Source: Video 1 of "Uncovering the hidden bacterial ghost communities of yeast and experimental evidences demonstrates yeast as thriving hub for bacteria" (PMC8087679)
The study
The authors isolated 29 yeast strains from soils, fruits and other sources in India, purified them by repeated streaking with chloramphenicol, and examined them by microscopy, staining, sequencing and co-culture. Candida tropicalis served as their model yeast.

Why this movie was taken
It belongs to the first, basic microscopy of the cultures, before the staining work. It is a time lapse of living Candida tropicalis, a budding yeast, taken on a Zeiss LSM 880 confocal microscope at 630X total magnification. The frames are a single greyscale panel that looks like a transmitted-light view; no stain or fluorescent marker is mentioned for this movie, so grey levels report only optical contrast. No added bacteria or other treatment is mentioned. The strain is not stated for this movie. Frame interval and total duration are not given, and the frames checked show no clock or scale bar. The blue strip at the left edge appears to lie outside the image.

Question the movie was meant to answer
What can be seen inside living, unstained yeast cells, and does any of it change over time?

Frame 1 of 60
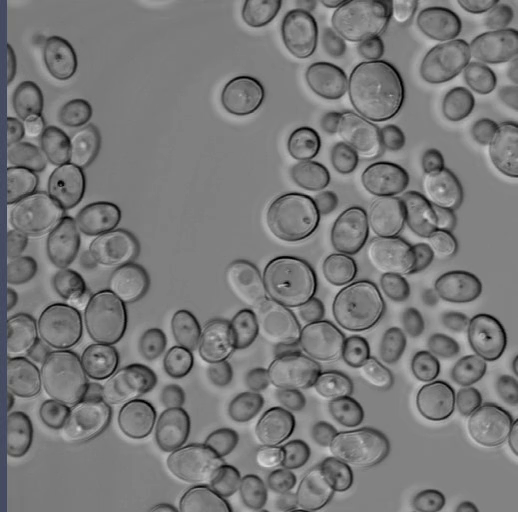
These are Candida tropicalis cells, each enclosed by a stiff glucan, mannoprotein and chitin wall and dividing by pushing out a bud that grows into a daughter. The culture holds small ovoid cells alongside much larger, rounder ones, and several large cells have a small one against their side. Those pairs could be mother and bud or just neighbours, since no neck is clearly resolved, and no filaments are evident.

Inside many of the large cells, a smooth, pale, rounded area fills most of the profile and leaves only a thin rim of cytoplasm. This is probably a swollen vacuole, the acidic compartment where yeast stores ions, amino acids and polyphosphate and breaks down material. Such enlargement is common in ageing or nutrient-limited yeast. Many cells contain one or a few compact specks, some apparently within the vacuole. They could be polyphosphate-rich granules, autophagic bodies, lipid droplets or, less conventionally, an internalised microbe. Refractive contrast alone cannot separate these, and whether a speck looks dark or bright depends partly on focus.

The movie can test mobility: a particle free in watery vacuolar sap should jiggle and wander, while one held in crowded cytoplasm should move less. This single frame shows the specks but not yet any motion.

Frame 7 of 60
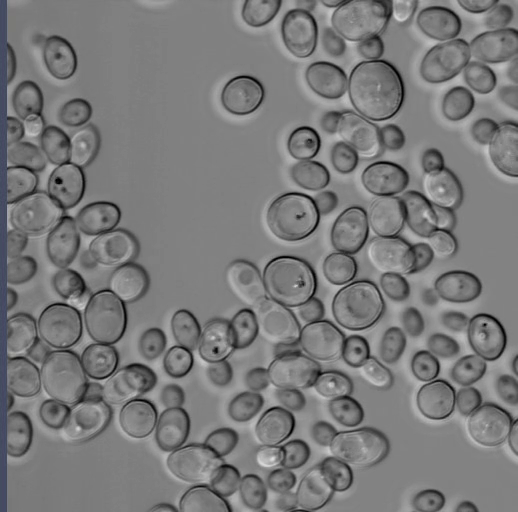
The specks inside several large, vacuolated cells are wandering, which supports the idea that they float free in watery vacuolar sap. In the big round cell at the centre of the cluster, a small group of particles keeps shifting and rearranging. In an oval cell further out, a dark speck leaves the middle, reaches the far side, comes back and goes out again, while a pale spot in the same cell stays put. Because the paths reverse and stay within the cell interior, thermal jostling (Brownian motion) is the simplest explanation, rather than transport along the cytoskeleton. Specks also flip between dark and bright while the walls stay sharp, so they are probably moving through focus.

Specks in many smaller cells hardly move, as expected if they are held in crowded cytoplasm or attached to something. Yeast vacuoles are known to contain such "dancing bodies", often polyphosphate-rich, but passive jiggling would look much the same for an autophagic body or an internalised microbe. No bud visibly grows, so either this interval is short compared with the cell cycle or the cells are not dividing.

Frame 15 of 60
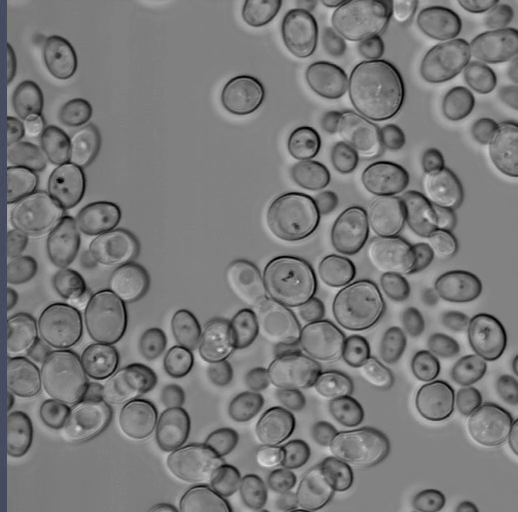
The particles keep wandering without settling, as expected for granules free in fluid, probably vacuolar sap. In the big central cell, several granules bunch, string out, bunch again and spread into a curved chain, yet stay close together, so they may be weakly sticky or loosely linked. The large cell above it carries its clump from mid-cell toward the wall. In the large cell beside it, particles roam within a rounded inner boundary, probably the vacuolar membrane, while another speck near its edge barely shifts.

In the oval cell, the dark speck circles back beside the pale spot, which still does not move and may be anchored or lie in cytoplasm. One smaller round cell also has shifting specks, so mobility probably depends on the compartment more than on cell size.

A small cell next to the central one changes from a round to an oval outline, most simply by tipping onto its side, since no bud grows elsewhere. None of this motion distinguishes granules from internalised microbes.

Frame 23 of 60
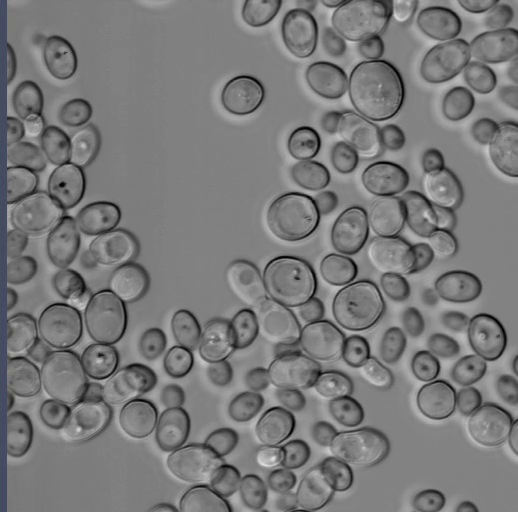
The vacuolar granules now look like separate particles diffusing in fluid, not one bound aggregate. In the big central cell they start as a curved chain, pack into a clump, then split into two dark bodies toward opposite sides of the interior before regrouping near the upper wall. This weakens my earlier idea that they are linked; any stickiness must be brief, and confinement in one vacuole could explain most of the clustering.

In the neighbouring large cell, particles still roam inside the rounded boundary and end up bunched beside the speck I had called nearly fixed. The cell above carries its clump from the bottom through mid-cell to the side. In the outlying oval cell, the dark speck repeatedly overlaps the stationary pale spot, then reaches the far edge.

Between frames, a body or group typically shifts by about a tenth to a fifth of its vacuole's width, sometimes a third or more, and groups also reshuffle. That is too coarse to follow each granule, or to rule out short bursts of swimming. Smaller cells' specks mostly stay put, and no bud visibly grows.

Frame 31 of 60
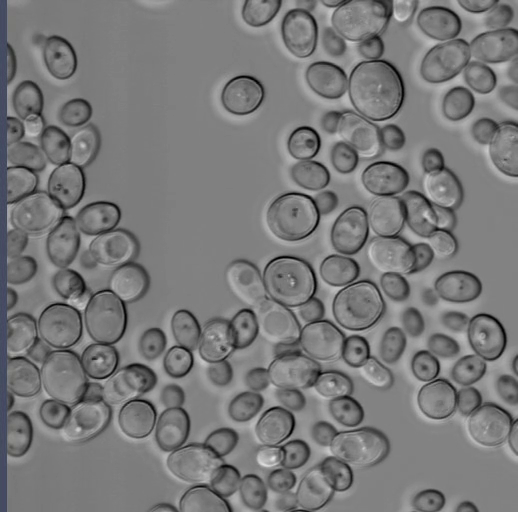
The granules are wandering through the depth of the vacuoles as well as across them, as expected for small bodies diffusing in a fluid-filled sphere. In the big central cell they leave the upper wall as dark bodies, spread through the middle and turn mostly bright. Fixed spots in other cells keep their contrast meanwhile, so focus drift alone cannot explain the flips.

The cell above the central one carries its compact clump to mid-cell, down and back, where it loosens. In an oval cell of the far cluster, one dark body roams past two specks that do not move: it leaves their side, visits the opposite end and comes back beside them. A smaller round cell in the same cluster has a dark body that circles a stationary pale spot. Mobile bodies are therefore not confined to the largest cells, and one cell can hold both free and fixed ones. In the outlying oval cell, the dark speck reaches the lower edge, then fades and turns briefly bright beside the pale spot, probably by leaving focus rather than dissolving.

A round cell near the cluster's edge overlaps its neighbour more and its single inner speck blurs, probably because the whole cell is rocking. No granule visibly crosses a cell wall, and none of this identifies what the granules are.

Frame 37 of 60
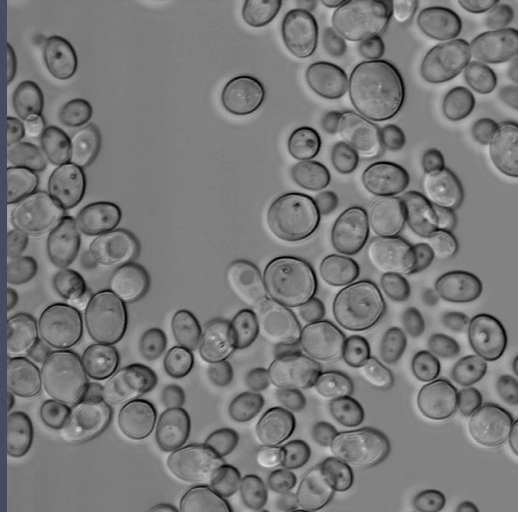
The central cell now gives the clearest sign that its granules occupy different depths of one vacuole. Bright and dark granules appear side by side, and a dark one separates from a bright pair before all turn mostly dark and regroup near the upper wall. Focus drift of the whole field would not give neighbours opposite contrast, though granules could also differ in composition.

In the outlying oval cell, the faded dark speck reappears beside the pale spot, drops toward the lower edge and returns. This supports my guess that it had left focus rather than dissolved.

The cell above the central one carries its granules toward the upper wall as a group that loosens only slightly, so stickiness may differ between vacuoles. In the neighbouring large cell, mobile granules return toward the middle while dark specks near the vacuolar edge stay put, perhaps attached to the membrane or in cytoplasm. The far-cluster oval cell shows the same contrast: its mobile body moves away from the two fixed specks into the upper half of the cell.

No bud visibly grows, and the granules' identity remains open.

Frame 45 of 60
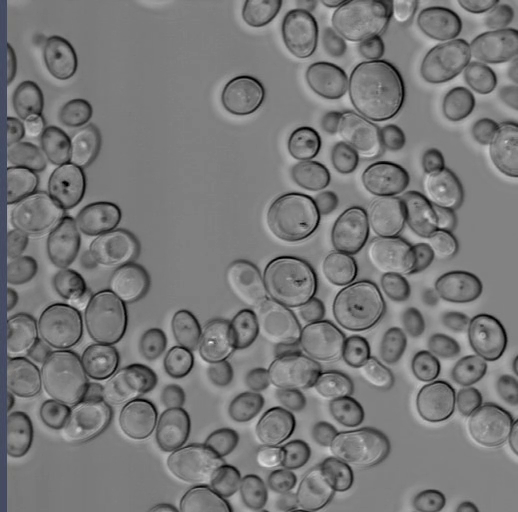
Free granules keep exploring their vacuoles with no lasting arrangement, still best explained by diffusion in fluid. In the central cell they form a dark chain with separate specks across the vacuole, then bright and dark bodies on opposite sides, and finally a loose line through the middle. The cell above carries its clump as a unit from the upper wall down one side to the lower edge, so its granules may stick together more strongly.

In the neighbouring large cell, mobile granules cross from one side and gather as a dark cluster near the centre, close to the nearly fixed specks. The outlying oval cell's dark speck travels from below the pale spot, around one side and over the top, while the pale spot stays put. One such circuit can arise by chance and does not show directed movement.

A small cell beside the central one rounds up again from an oval outline. This probable reversal supports tipping or rocking over growth. No bud visibly enlarges, and the granules remain unidentified.

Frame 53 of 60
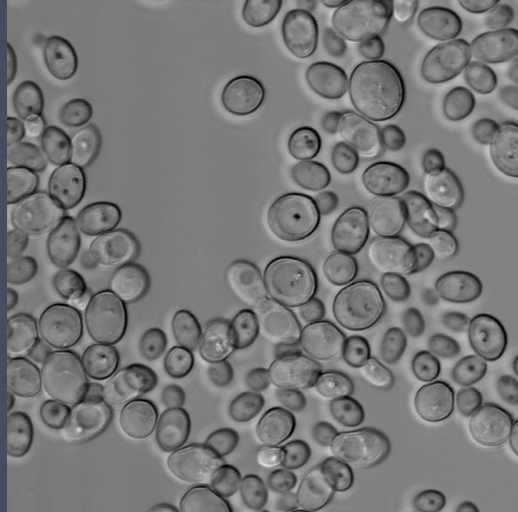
The granules stay mobile inside intact vacuoles, and cells differ in how tightly theirs hold together. The cell above the central one keeps a single clump that drifts from the lower wall to one side, loosens briefly, then reaches mid-cell compact again. Its granules probably stick together, reversibly. The central cell's granules instead split into separate dark and bright bodies and end as a mixed group on one side. Differences in granule surface or vacuolar sap could explain this, but neither is visible.

The neighbouring large cell almost loses its mobile granules from view, then shows them again near the upper edge, while a speck at the vacuolar boundary stays put. Granules leaving focus explain this better than breakdown and re-formation. In the outlying oval cell, the dark speck goes around the pale spot to the far edge, fades and returns beside it. In the far-cluster oval cell, the mobile body leaves its two fixed neighbours and crosses to the opposite side of the cell, where it stays through the end of this stretch.

The round cell that had rocked against its neighbour now shows a bright body inside, probably turned into view with the cell. No bud visibly grows, and no granule visibly divides or leaves its cell.

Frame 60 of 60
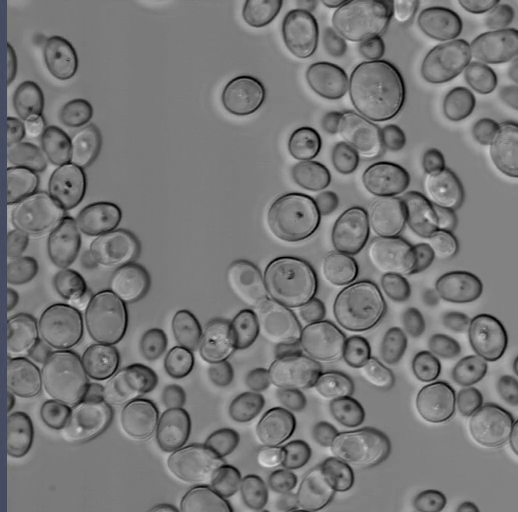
To the end, the vacuoles keep their granules mobile but enclosed, with no trend toward settling, dispersal or multiplication, as expected for passive diffusion in fluid. The central cell's granules spread as mixed bright and dark bodies, bunch into a dark row near the upper wall, then scatter and regroup nearer mid-cell. In the far-cluster oval cell, the mobile body returns across the cell, meets the two fixed specks and moves off again; it passes them without sticking. In the outlying oval cell, the dark speck drops below the pale spot, fades and darkens there, then appears faintly above it and turns bright at the end, probably at another depth.

In the neighbouring large cell, the edge specks stay put while the mobile granules shift opposite them. No bud visibly enlarges.

The movie therefore shows mobile intracellular bodies, but Brownian motion needs no metabolism and can continue in dead cells. Polyphosphate, nucleic-acid and vacuolar-membrane stains, plus faster tracking, would help separate granules from internalised microbes.

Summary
*Candida tropicalis* cells are walled and divide by budding. Many large cells here contain a smooth, rounded compartment, probably a swollen vacuole that stores nutrients and degrades material. In several of them, small bodies wander through this compartment without visibly leaving the cell, as expected for thermal diffusion in watery sap.

From frames 1 to 15, the central cell's bodies regroup repeatedly, from a compact group to a curved chain. By frame 23 they have separated into two bodies and regrouped, so they are not permanently linked. Around frames 31 to 37, neighbouring bodies show opposite contrast, probably because they lie at different depths. From frames 45 to 60 they keep rearranging, with no trend toward settling or multiplying. The cell above keeps its clump together: its granules spread only about half as widely as the central cell's. In the five vacuoles followed, bodies or groups typically shift by 10 to 17 per cent of the vacuole's width per frame. Their spread stops growing after several to about a dozen frames, and one step does not predict the direction of the next, as expected for a confined random walk. Specks in many smaller cells barely move, probably because they are attached or held in crowded cytoplasm. A few whole cells rock, but no bud visibly enlarges, so the movie probably covers little of a cell cycle, although resting or dead cells would look similar. Real times are unknown.

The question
The movie answers this partly. It clearly shows walls, large rounded vacuole-like compartments and small refractile bodies inside unstained cells, and it shows that some bodies change position. Frames 1, 15, 31, 45 and 60 show different arrangements in the central cell and the cell above it, while the surrounding walls hardly change. Frames 31 to 37 best support movement through depth.

The movie does not identify the bodies. Polyphosphate granules, autophagic bodies and internalised microbes could all move this way, and lipid droplets remain possible for some specks. Other work on *Candida* has read bodies moving rapidly in vacuoles as internalised bacteria, using DNA and antibody tests rather than movement alone (PMC7350375). In a companion movie of this study, a fluorescently tagged bacterium wanders inside a *C. tropicalis* vacuole in much the same way, so this motion neither establishes nor excludes a microbe. The frame spacing cannot rule out short bursts of swimming, and movement alone does not prove that the bodies, or the yeast, are alive.

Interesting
First, granules cluster differently between vacuoles: the central cell's often scatter, while those in the cell above usually travel as a clump. Sap chemistry or granule surfaces may differ. I am fairly sure of the difference in these two cells but unsure of its cause. Fast three-dimensional tracking with vacuolar pH and polyphosphate dyes would test it.

Second, fixed and mobile bodies share the same cell. The outlying oval cell holds a stationary pale spot while a dark speck circulates around it (frames 1 to 60), and an oval cell in the far cluster has one dark body roaming past two specks that never move. The fixed ones could be lipid droplets or membrane-attached bodies outside the vacuole. The contrast in mobility is clear, but their location is a guess; lipid and vacuolar-membrane dyes in z-stacks would settle it.

Third, cells in one culture differ in size and in whether they show mobile bodies; some large cells appear smooth inside. This could reflect age, nutrient state, ploidy, viability or a mixed culture. The variation is clear and the cause unknown. Bud-scar, DNA-content and viability staining, plus single-cell regrowth and sequencing, would help.

